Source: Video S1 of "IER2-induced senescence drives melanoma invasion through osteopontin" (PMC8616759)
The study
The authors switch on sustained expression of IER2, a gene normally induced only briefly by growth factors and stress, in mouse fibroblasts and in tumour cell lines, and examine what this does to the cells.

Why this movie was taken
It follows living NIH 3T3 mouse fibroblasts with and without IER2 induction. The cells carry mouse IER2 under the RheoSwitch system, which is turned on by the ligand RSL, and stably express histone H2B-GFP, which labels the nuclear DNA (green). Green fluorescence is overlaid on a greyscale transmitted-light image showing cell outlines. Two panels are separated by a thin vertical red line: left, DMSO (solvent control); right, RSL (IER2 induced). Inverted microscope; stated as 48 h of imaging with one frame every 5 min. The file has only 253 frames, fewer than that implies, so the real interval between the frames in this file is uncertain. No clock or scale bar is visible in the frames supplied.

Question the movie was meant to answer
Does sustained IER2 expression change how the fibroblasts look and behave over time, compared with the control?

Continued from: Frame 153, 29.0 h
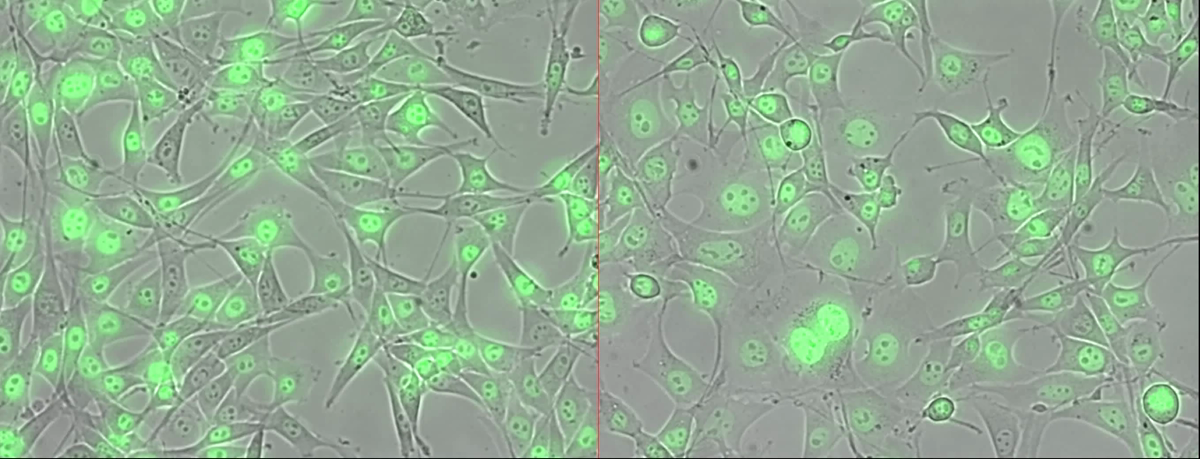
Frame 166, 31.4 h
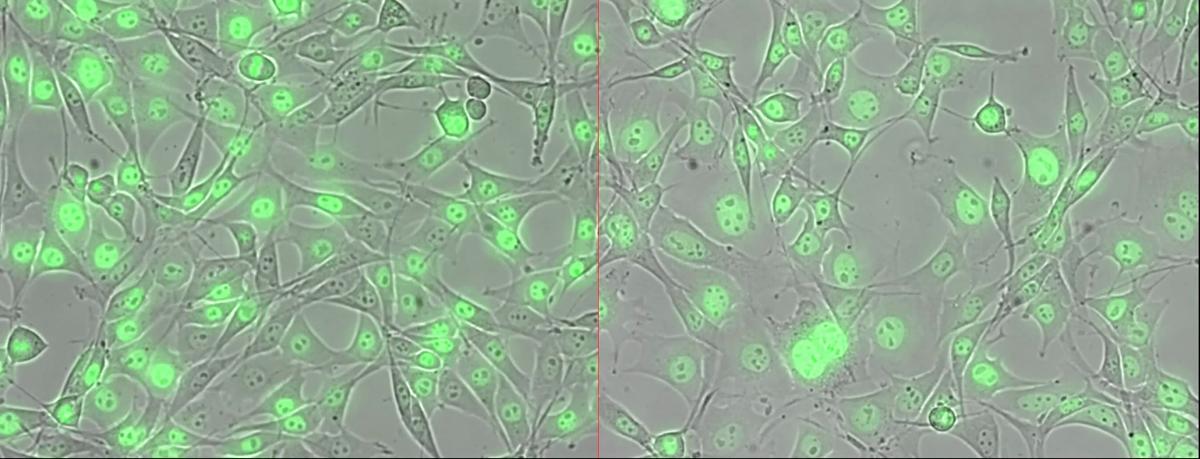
Both cultures keep dividing, with several RSL cells completing mitosis, so sustained IER2 still permits cytokinesis and respreading. The large-nucleated RSL cell at the far edge becomes a pair by 29.7 h and starts to flatten by 30.1 h, confirming mitosis. A cell beside the large bright nucleus rounds by 29.3 h and is two by 30.1 h; its brighter neighbour then rounds at 31.4 h, tethered by a retraction fibre. Another RSL cell shows parallel H2B bands at 30.7 h, consistent with anaphase. The small round cell near the lower edge never respreads, so it is more likely arrested or poorly attached than in normal mitosis.

In the control, a weakly labelled spindle cell shortens by 30.7 h, is round at 31.0 h and is two by 31.4 h, while its bright neighbour retracts too. Another pair carries compact H2B masses at 29.7 h, consistent with telophase.

Controls fill more of their gaps with slim cells, while many RSL cells stay broad and the giant cell barely moves, its nuclei still crowded. Shape and local density therefore still differ more clearly than ability to divide.

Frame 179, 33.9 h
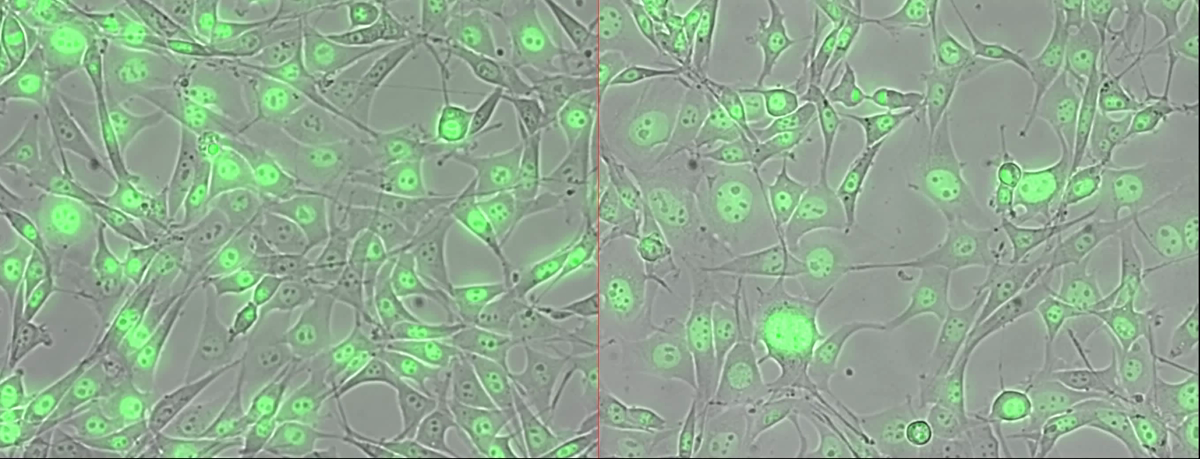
Both cultures continue to divide. The RSL cell tethered by a retraction fibre stays round to 33.1 h and is two bodies by 33.5 h, a slower mitosis than most. Another beside the giant cell has a metaphase-like H2B plate at 32.8 h and is two cells by 33.1 h. A large-nucleated RSL cell near the upper edge breaks into blebbing bright bodies from 33.1 h and leaves several small H2B-positive bodies; multipolar division or fragmentation could explain this.

The giant RSL cell draws in its margin by 33.5 h, and its nuclei now form one compact, granular mass. Contraction could be stacking them, or it may be approaching mitosis, though its earlier retraction ended in respreading.

In the control, a metaphase cell at 32.8 h yields slim, crawling daughters by 33.5 h, and a large-nucleated cell divides by 33.5 h and flattens by 33.9 h. Nearby, small rounded bodies with compact H2B become granular at 33.9 h, probably apoptosis. Broad RSL cells persist, though slender ones remain.

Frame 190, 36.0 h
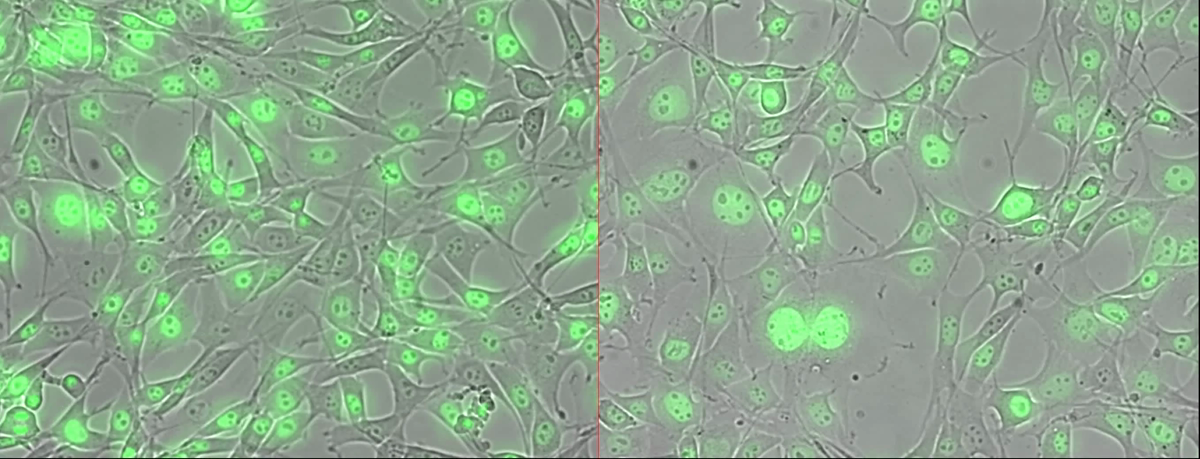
The giant RSL cell reverses its contraction and flattens again, separating its crowded chromatin into two large nuclei. Its margin is still drawn in at 34.3 h, two lobes appear by 34.7 h, and by 36.0 h two smooth nuclei with nucleolus-like dark patches lie side by side. I see no furrow or condensed chromosomes, so stronger spreading probably unstacked nuclei already present; a missed mitosis without cytokinesis remains possible. This weakens my suggestion of more than two nuclei.

Just above it, another RSL cell rounds by 34.7 h and blebs into bodies by 35.2 h, probably dividing. The persistently rounded cell near the lower edge disappears by 34.7 h, probably by detaching.

In the control, a cell with a plate-like H2B mass at 35.0 h is two cells by 35.2 h and respreading by 35.6 h. Another goes from a plate to separate bodies between 35.6 and 36.0 h. A dark, lobed cluster near the lower edge at 36.0 h could be cytokinetic blebbing or death. RSL cells remain sparser, but death and division alone do not yet explain why.

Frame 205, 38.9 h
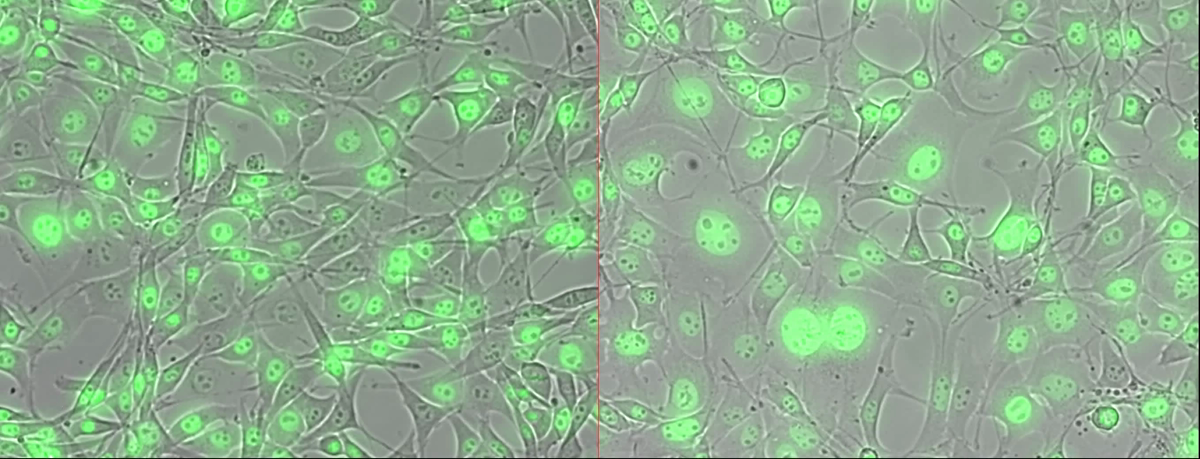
Controls keep dividing and crawling into bundles, while RSL cells still divide but stay broader and sparser. Beside the large-nucleated control cell, an almost unlabelled neighbour draws in by 37.3 h, is two dark round bodies at 37.9 h and has flattened by 38.5 h. A brighter cell below it contracts with compact, irregular H2B at 37.9 h and leaves two small nuclei by 38.5 h, a probable division. Slim controls also gather into a parallel strand beside a widening gap, probably guided by contact with one another. The dark, lobed control cluster seen at 36.0 h is gone by 36.6 h without obvious debris, favouring cytokinetic blebbing over death.

With RSL, a spread cell becomes a round pair by 37.9 h and then two spiky cells, so mitosis and respreading still work. Near the lower edge, another blebs by 38.5 h and remains round among scattered beads at 38.9 h, possibly apoptosis, though respreading would argue against it. The giant cell stays flat with its two nuclei side by side.

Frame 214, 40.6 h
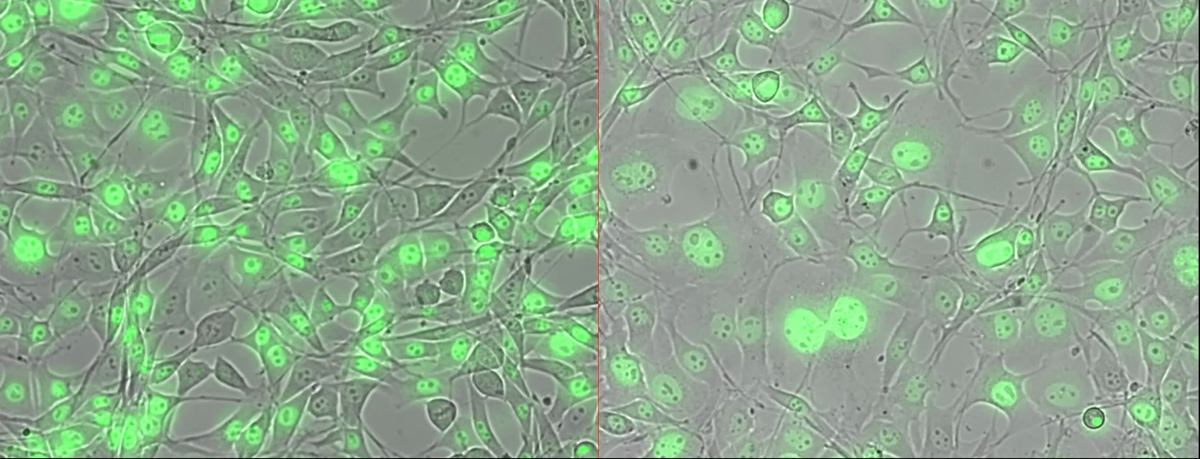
Control fibroblasts run through several fast divisions as their strands thicken, while RSL cells mostly hold their broad positions. Beside the control strand, a cell with granular H2B at 39.2 h, probably prophase, has a metaphase-like plate at 39.4 h, is two round bodies at 39.6 h and is respreading by 40.6 h. An almost unlabelled neighbour, flat at 40.0 h, is furrowed around two dark chromatin bands at 40.4 h, then becomes two tapered daughters by 40.6 h. Release of adhesions, ring contraction and respreading follow each other quickly.

With RSL, the blebbing cell near the lower edge loses its surrounding beads but stays a compact ball with bright H2B, making death or detachment likelier. A round cell near the upper edge persists throughout, and two others have rounded by 40.6 h. I see no plates or completed divisions among them, so they could be delayed in mitosis or merely contracted; three cells do not establish arrest. The giant cell stays flat, its two nuclei touching.

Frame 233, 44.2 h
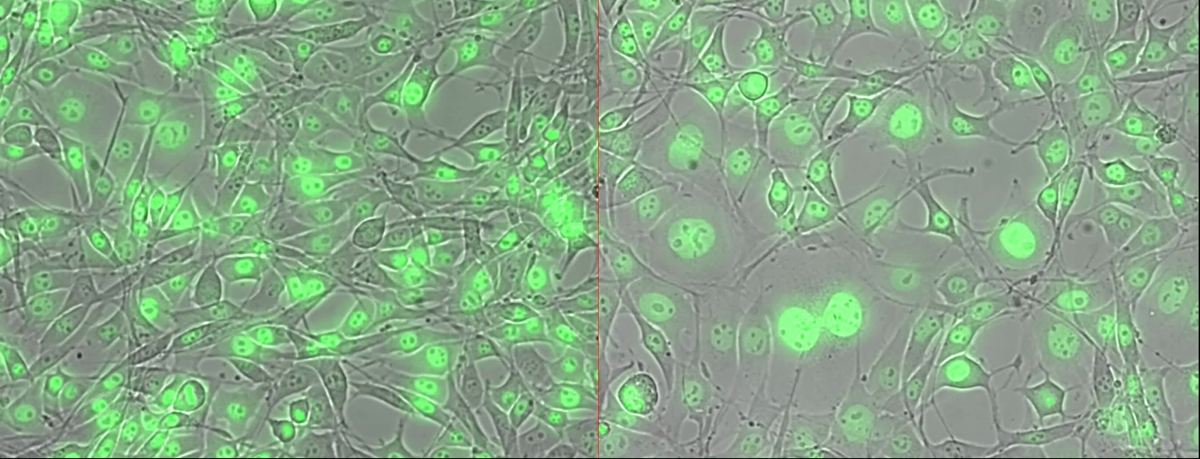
Control fibroblasts keep dividing while their strand loosens, its cells crossing at new angles and spanning the gap beside it. This again suggests that bundles are temporary contacts among motile cells. Just above the strand, paired round bodies with compact H2B at 43.0 h, consistent with telophase, become two oval nuclei by 43.6 h. An almost unlabelled pair, round at 43.0 h, has respread by 43.6 h, and near the lower edge a round cell carries a metaphase-like plate at 44.2 h.

With RSL, a large-nucleated cell above the giant cell contracts at 43.0 h and gives way to smaller bodies by 43.6 h, possibly dividing, though I cannot pick out two daughter nuclei. One of the previously rounded cells loosens after about four hours as a ball, with a single nucleus of unchanged size and no division, so it was probably contracted rather than mitotically arrested. Another stays round near the upper edge, now for many hours, unresolved. The compact ball leaves its site, and a similar ball appears elsewhere, favouring detachment, perhaps after death. The giant cell remains flat and binucleate among broad neighbours.

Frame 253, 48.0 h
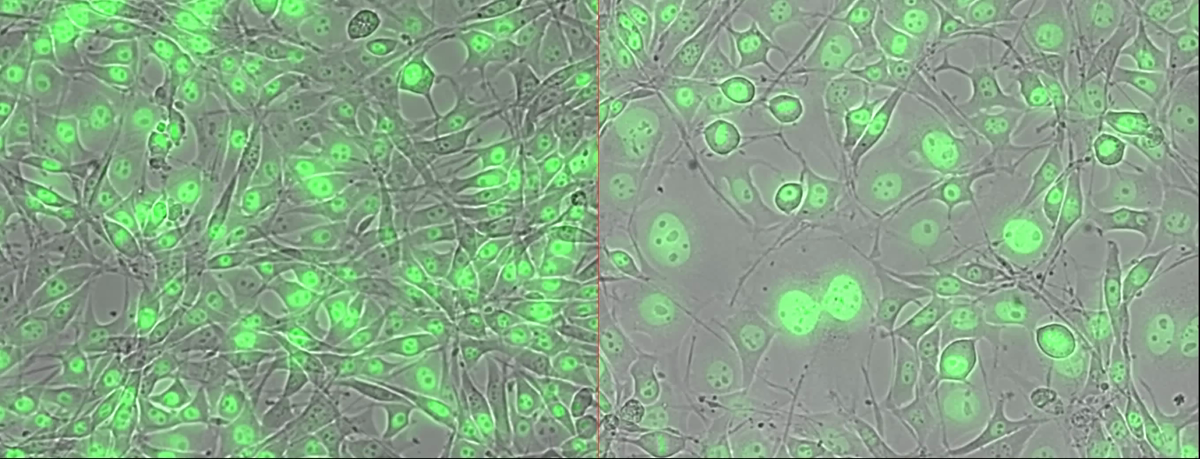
RSL-treated fibroblasts still enter mitosis at the end of the movie, and rounded cells pile up. Two flat neighbours near the upper edge round between 47.4 and 48.0 h and carry band-like H2B, consistent with metaphase. Rounding and mitosis also come apart: a spindle-shaped RSL cell balls up by 46.1 h, and the long-rounded cell near the upper edge stays a ball, yet neither shows clear chromosome condensation. Weakened adhesion or sustained contractility is likelier than mitotic arrest. A large-nucleated RSL cell is drawn in by 45.1 h and stays contracted to about 47.8 h around one nucleus of unchanged size, and a second large-nucleated cell near it rounds at 47.0 h. At the lower right, a star-shaped cell rounds and fragments by 46.1 h, probably dying. The giant cell remains flat and binucleate.

In the control, a weakly labelled cell near the lower edge, round at 45.5 h, is two by 46.1 h. Slim cells now overlap almost throughout, although one cell breaks into beaded bodies at 48.0 h.

Over the movie, labelled nuclei rise from about 25 to 155 in the control but only from about 35 to 95 with RSL, whose cells end broader, sparser and less aligned. This suggests altered spreading and polarity with slower net growth, not a complete cycle block; a ligand-only control would be needed to attribute it to IER2.

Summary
NIH 3T3 fibroblasts move by balancing protrusion and adhesion against actomyosin pulling. To divide, they release adhesions, round up, split and respread. H2B-GFP shows their chromatin, while IER2 level is only inferred from RSL treatment.

At 0 h both cultures are sparse, with spindle-shaped and polygonal cells, about 25 labelled nuclei in the control field and 35 with RSL. Both divide through the first day, and at 25.0 h they hold broadly similar numbers, around 70 to 75, with similar free substrate. By then controls form shifting strands of slim cells, while many RSL cells are broad and evenly spaced.

The cultures then separate. Controls reach about 155 labelled nuclei, fill most gaps by 36.0 h and overlap almost everywhere by 48.0 h. The RSL culture gains only about a third more, to roughly 95, and keeps wide gaps between flat cells, large nuclei and thin processes. Mitoses still occur, with band-like H2B as late as 48.0 h, so the cycle is not fully blocked, but some are abnormal: one large RSL cell divides into three at 20.6 h, another cleaves three ways at 27.8 h, and RSL cells stay round for long periods more often than controls. Controls double about every 18 h on the labelled times, plausible for this line, so the labels cannot be far off.

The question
The movie answers this largely, for one field. RSL-treated fibroblasts become broader, flatter and less aligned than controls, move less during the first day, and expand more slowly. Their nuclei shift about 3 to 4 pixels between frames against about 5 in controls up to 24 h; the difference vanishes late, when controls are crowded. Shape differs by 25.0 h, and density differs clearly at 36.0 and 48.0 h.

Division is also less orderly with RSL, though not uniquely so. A large control cell holds condensed chromosomes for over two hours, breaks into several bodies at 14.7 h and leaves a cell with several small nuclei. A binucleate control cell divides into two large mononucleate cells at 20.2 h.

The movie cannot show whether slower growth comes from longer cycles, cell loss or emigration. It is one field per condition, with no IER2 readout and no RSL-treated control lacking the IER2 construct. Lower density may itself favour spreading.

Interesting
1. *Growth slows although mitosis continues.* RSL cells double once in the first day but add only about a third in the second, while controls double again. Some RSL cells may leave the cycle while others divide. Large, flat cells resemble senescent fibroblasts described elsewhere, but nothing here marks senescence. I am fairly sure of the slowing, since several ways of counting agree on it, and unsure of its cause and exact size, because flat, dim nuclei are easy to miss. Lineage tracking, EdU, p21 and senescence-associated β-galactosidase would test it.

2. *Large nuclei accumulate with RSL, and some large cells divide abnormally.* Outsized nuclei rise from about one to eight or ten per field, while controls stay at one to four. The giant cell was large from the start and shows no sign of mitosis, so it is not evidence for IER2. The tripolar division is clear, and three-way division of a polyploid cell would give unequal daughters; in mouse wound fibroblasts, failed cytokinesis is followed by aneuploidy and senescence markers (PMC4505553). Whether IER2 causes polyploidy or only flattens nuclei is open. DNA content, nuclear volume, centrosome and membrane labelling would separate these.

3. *RSL cells stay round for longer.* About 16% of RSL rounding episodes last 1.5 h or more, against about 4% in the control, and one RSL ball near the upper edge persists from about 33.5 h to the end. Some of these are slow mitoses with condensed H2B; others keep one intact nucleus, suggesting weak adhesion or high contractility. I am moderately sure of the difference, because round cells are harder to follow in the crowded control. Phospho-histone H3, paxillin and myosin imaging, with mild ROCK inhibition, would test it.

